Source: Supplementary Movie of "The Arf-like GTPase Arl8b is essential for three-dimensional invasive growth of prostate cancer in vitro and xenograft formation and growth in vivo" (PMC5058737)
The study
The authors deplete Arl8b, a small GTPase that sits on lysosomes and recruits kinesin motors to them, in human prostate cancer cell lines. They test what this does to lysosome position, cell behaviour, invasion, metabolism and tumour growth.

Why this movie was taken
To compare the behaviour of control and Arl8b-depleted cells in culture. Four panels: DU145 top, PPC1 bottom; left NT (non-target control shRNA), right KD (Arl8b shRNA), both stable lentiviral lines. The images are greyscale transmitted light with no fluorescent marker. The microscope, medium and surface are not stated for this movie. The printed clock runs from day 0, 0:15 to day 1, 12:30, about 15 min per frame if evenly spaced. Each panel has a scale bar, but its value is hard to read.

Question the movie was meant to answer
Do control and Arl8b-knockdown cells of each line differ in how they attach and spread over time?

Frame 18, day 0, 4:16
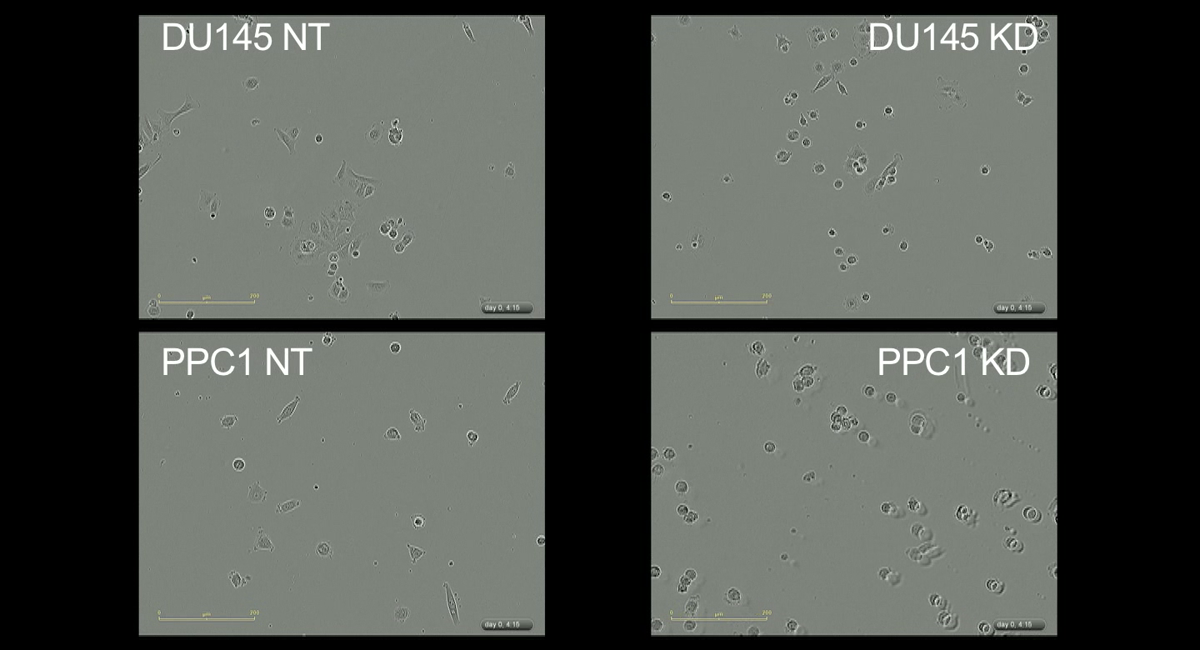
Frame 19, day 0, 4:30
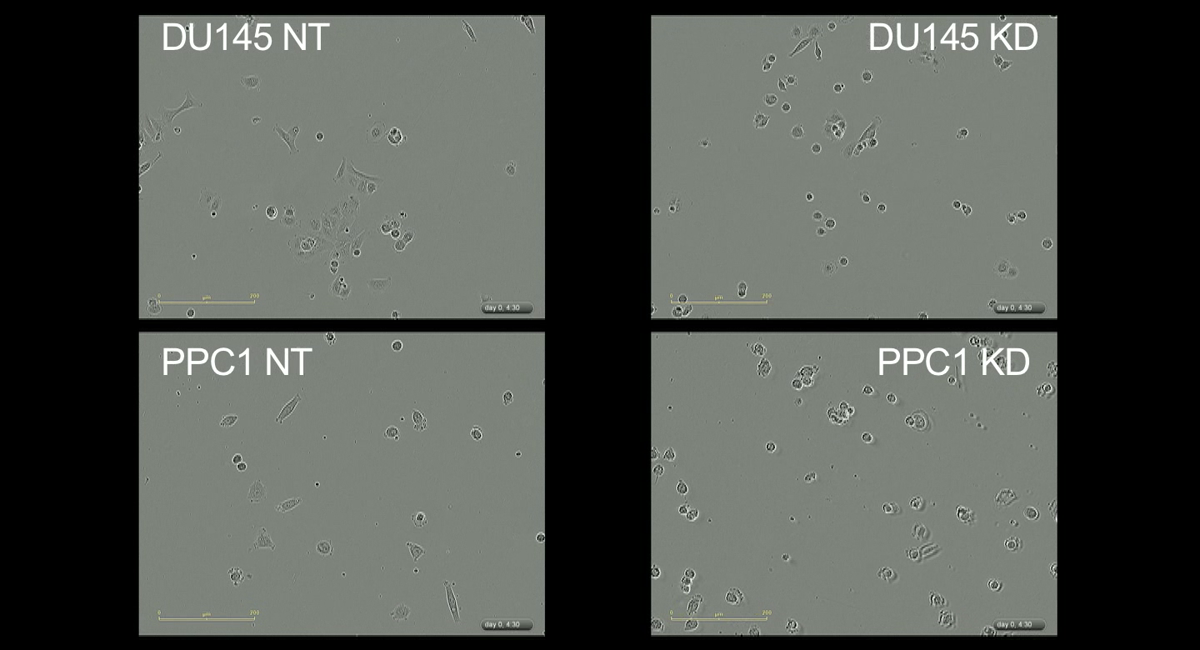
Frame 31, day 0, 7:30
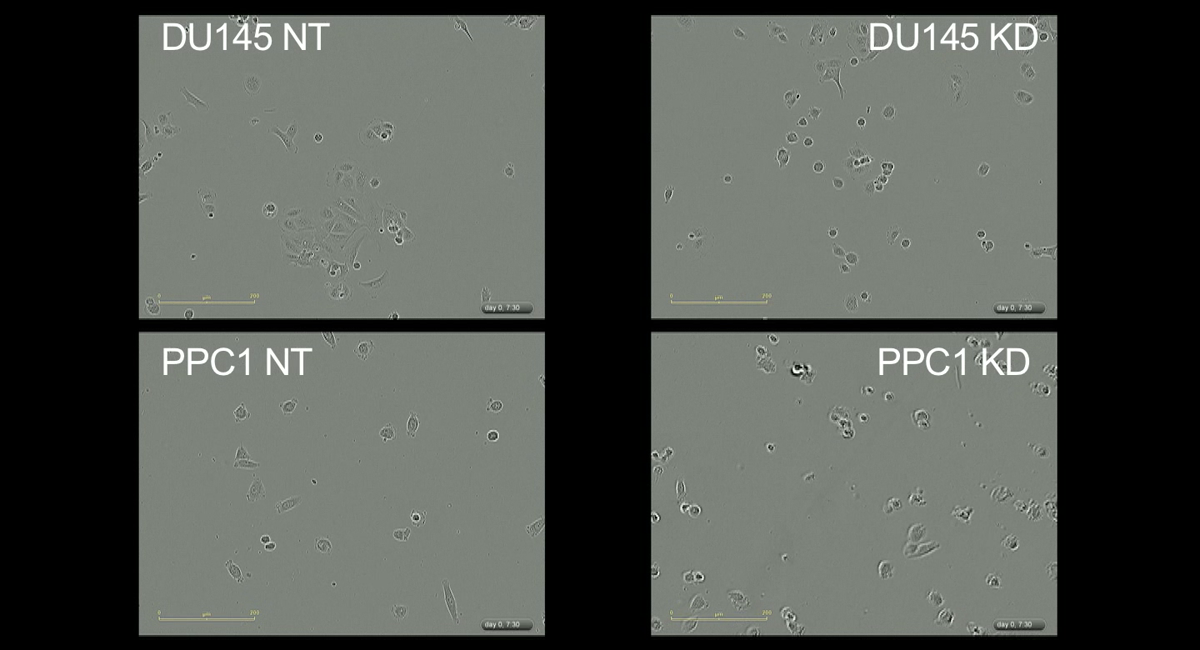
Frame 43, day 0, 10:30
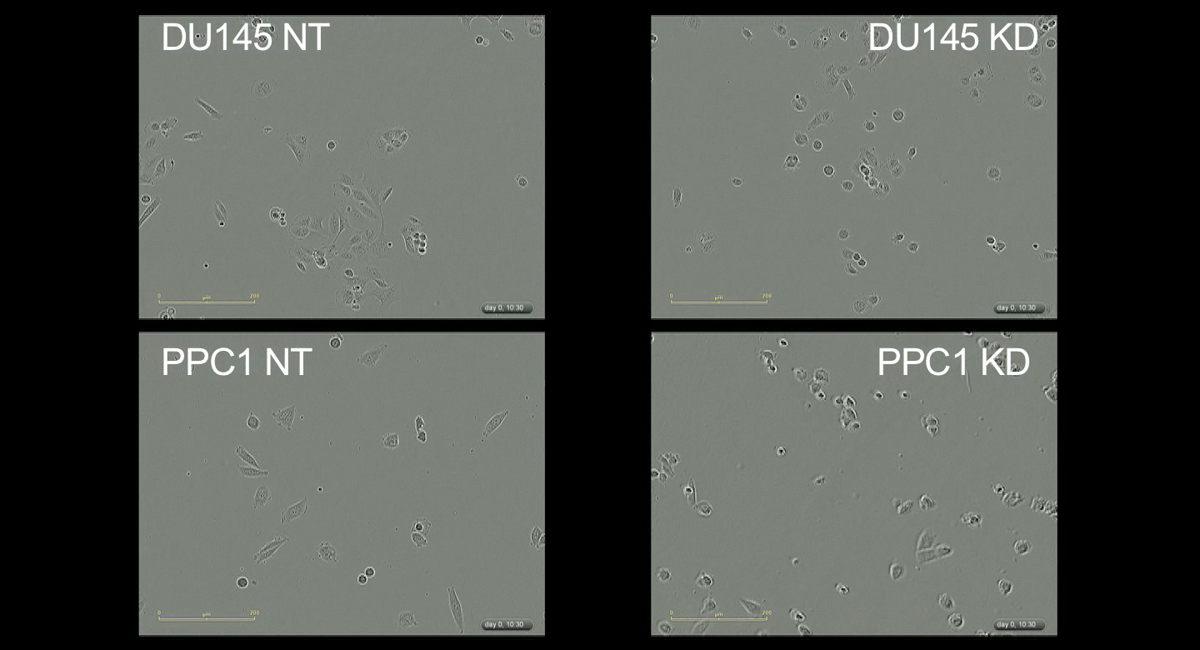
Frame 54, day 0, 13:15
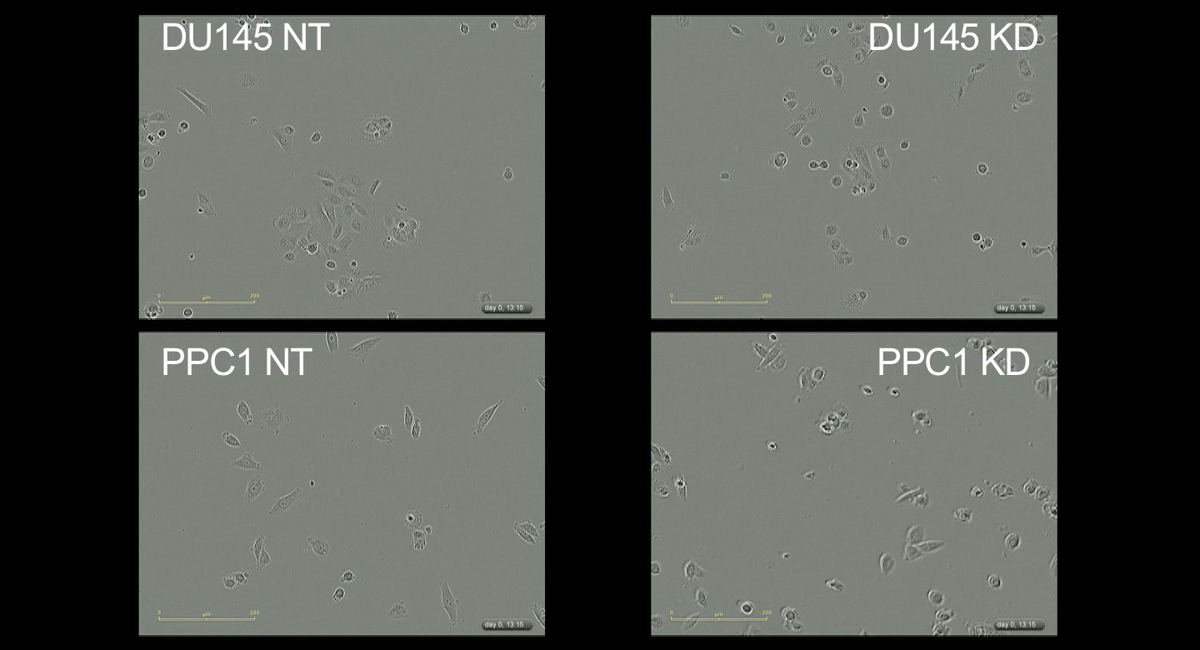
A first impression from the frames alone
Divisions look rarer and start later per cell in PPC1 knockdown, although single mitoses look normal. Seen: the sparse PPC1 control field shows its first completed division by 4:30 and keeps producing rounding-to-doublet sequences in most later intervals. The knockdown field holds several times more cells, yet the first clear division comes at about 13:30 and only a handful are identified over the whole movie. Those that occur round, double and respread on a control-like schedule. Established: adherent cells generally need adhesion and spreading signals to pass G1. Inference: delayed spreading may hold depleted cells before S phase, so a growth defect could follow from the attachment defect rather than from mitosis. The division tally comes from notes that were not an exhaustive count, and round cells hide mitoses.

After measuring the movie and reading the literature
Arl8b-depleted PPC1 cells divide late, then catch up
In the single filmed field of Arl8b-depleted PPC1 prostate cancer cells, only 1 of 9 counted divisions came in the first 32.5 hours after filming began (15 of 24 in the much sparser control field), and hand-picked spread cells shared the delay, so slow spreading alone does not explain it; the cause is untested.

The tests that would identify a cause (replicate wells, matched density, viability, S-phase marker, rescue) cannot be run on this movie, so what follows is a timing observation from one field per condition.

The first reader saw fewer and later divisions in Arl8b-depleted PPC1 cells. I recounted after registration, reading the knockdown on every frame. The observation holds. About 17 control cells give 24 mitoses, from 4:30 onward. About 60 knockdown objects give nine, plus two possible. Only 1 of these 9 falls before 32.5 hours, against 15 of 24 in the control; eight follow in the last four hours. Per cell-hour the gap is about 20-fold in the first day, but about two-fold and no longer clear (p=0.08) at the end. This is a lag followed by partial or full catch-up, not a lasting low rate. The knockdown mitoses checked round briefly and give two daughters.

The proposed mechanism was that slow spreading holds cells before S phase. S phase was not measured, but the shapes argue against it. Three fan cells were spread by 3-4 hours, and the first divided at about 33.5 hours. Among attached founders, 1 of 23 knockdown and 7 of 16 control cells divided within a day. That comparison has limits: the founder lists were made by hand after the fact, and in the strictest version (6 of 16 vs 1 of 15) it is not significant (p=0.083). In DU145, also reported to spread late on depletion, four knockdown divisions checked at 10-15 hours came from compact cells; DU145 was not counted exhaustively. Other cycling cells divide without spreading when MAPK is active.

What remains is the state of this well or an Arl8b effect peculiar to PPC1. I lean to the first, at about 50%. The field holds clumps and inert objects, density is unequal, the plate seems to have moved at about 24.5 hours, and the long gap is not seen in DU145 knockdown. Against this, the late dividers looked attached and healthy all day, and the authors report viable knockdown cells a day after a different preparation. Figure 6A shows near-equal four-day growth in complete medium, the medium used here; a confluence endpoint could hide a first-day lag.

The passages read report delayed spreading from this movie but no division timing, and searches found no closer report. A lag after replating is ordinary in cell culture, so I rate this as a new case of a known kind.

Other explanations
1. Cell-line-specific Arl8b effect on cycle re-entry, about 25%. For: lag in attached cells; healthy late dividers. Against: one field, no long gap in DU145 KD, near-equal four-day growth. Untested.
2. Delayed spreading holds KD cells before S phase (first reader), about 12%. For: delayed spreading is reported by the paper; the strictest founder comparison is not significant (p=0.083). Against: fan cells spread by 3-4 h, and the first of the three divided only at frames 135-136 (33.5 h); 1/23 attached KD founders divided in a day vs 7/16; one compact PPC1 KD cell divided at frame 141; the 4 checked DU145 KD mothers were compact just before mitosis, though mitotic rounding itself blurs this. Not excluded: an early adhesion signal with a long delay, since S phase was not measured.
3. Missed mitoses from crowding, defocus or the label, about 10%. Against: the frame-52-56 mitosis is plain in the same focus conditions, KD was read on every frame, and eight later ones were found. A few misses are likely, about twenty are not.
4. A mitotic defect, about 3%. Against: in the KD mitoses checked, rounding is short and two daughters form.
The plate movement may have helped time the late burst, as both PPC1 fields divide at 32-36 h, but it cannot explain the earlier gap.

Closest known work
Nearest opened: PMC5058737 (source; passages and Fig. 6): same lines, delayed spreading and near-equal four-day growth. Left as new: the per-cell timing, 1 of 9 KD divisions before 32.5 h vs 15 of 24 in NT, in one field.
PMC3535415 (passages read): cycling CHO and N2A cells enter S phase and divide without spreading if MAPK is active; other cells, argues against the spreading mechanism.
PMC7591908 (passages read): Arl8b knockdown did not affect breast cancer cell viability or alter radiosensitivity in a colony assay, but reduced the radiation-induced increase in tumour growth; no division timing in passages read.
PMC6176938 (passages read): Drosophila Arl8-null clones keep dividing.
PMC9406542, PMC6122981, PMC12849086 (abstracts only): adhesion-cycle coupling; peripheral lysosomes and mTORC1.
Seven searches found no closer report.

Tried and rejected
Automatic segmentation counts: rejected, debris inflated NT about 2.4-fold. KD pair near (42,250), frames 62-82: two cells in contact since the first hours, not daughters. KD left-edge and top clusters: numbers seem to change but no sphere-to-doublet sequence. KD cell at lower right, frames 120-131: rounds and elongates, outcome at the edge unclear, not counted. NT right-edge 'division' at frames 41-47: a second cell entering. NT cell rounding at frames 135-142: no clean doublet, not counted. A check failed and was rerun as a check.

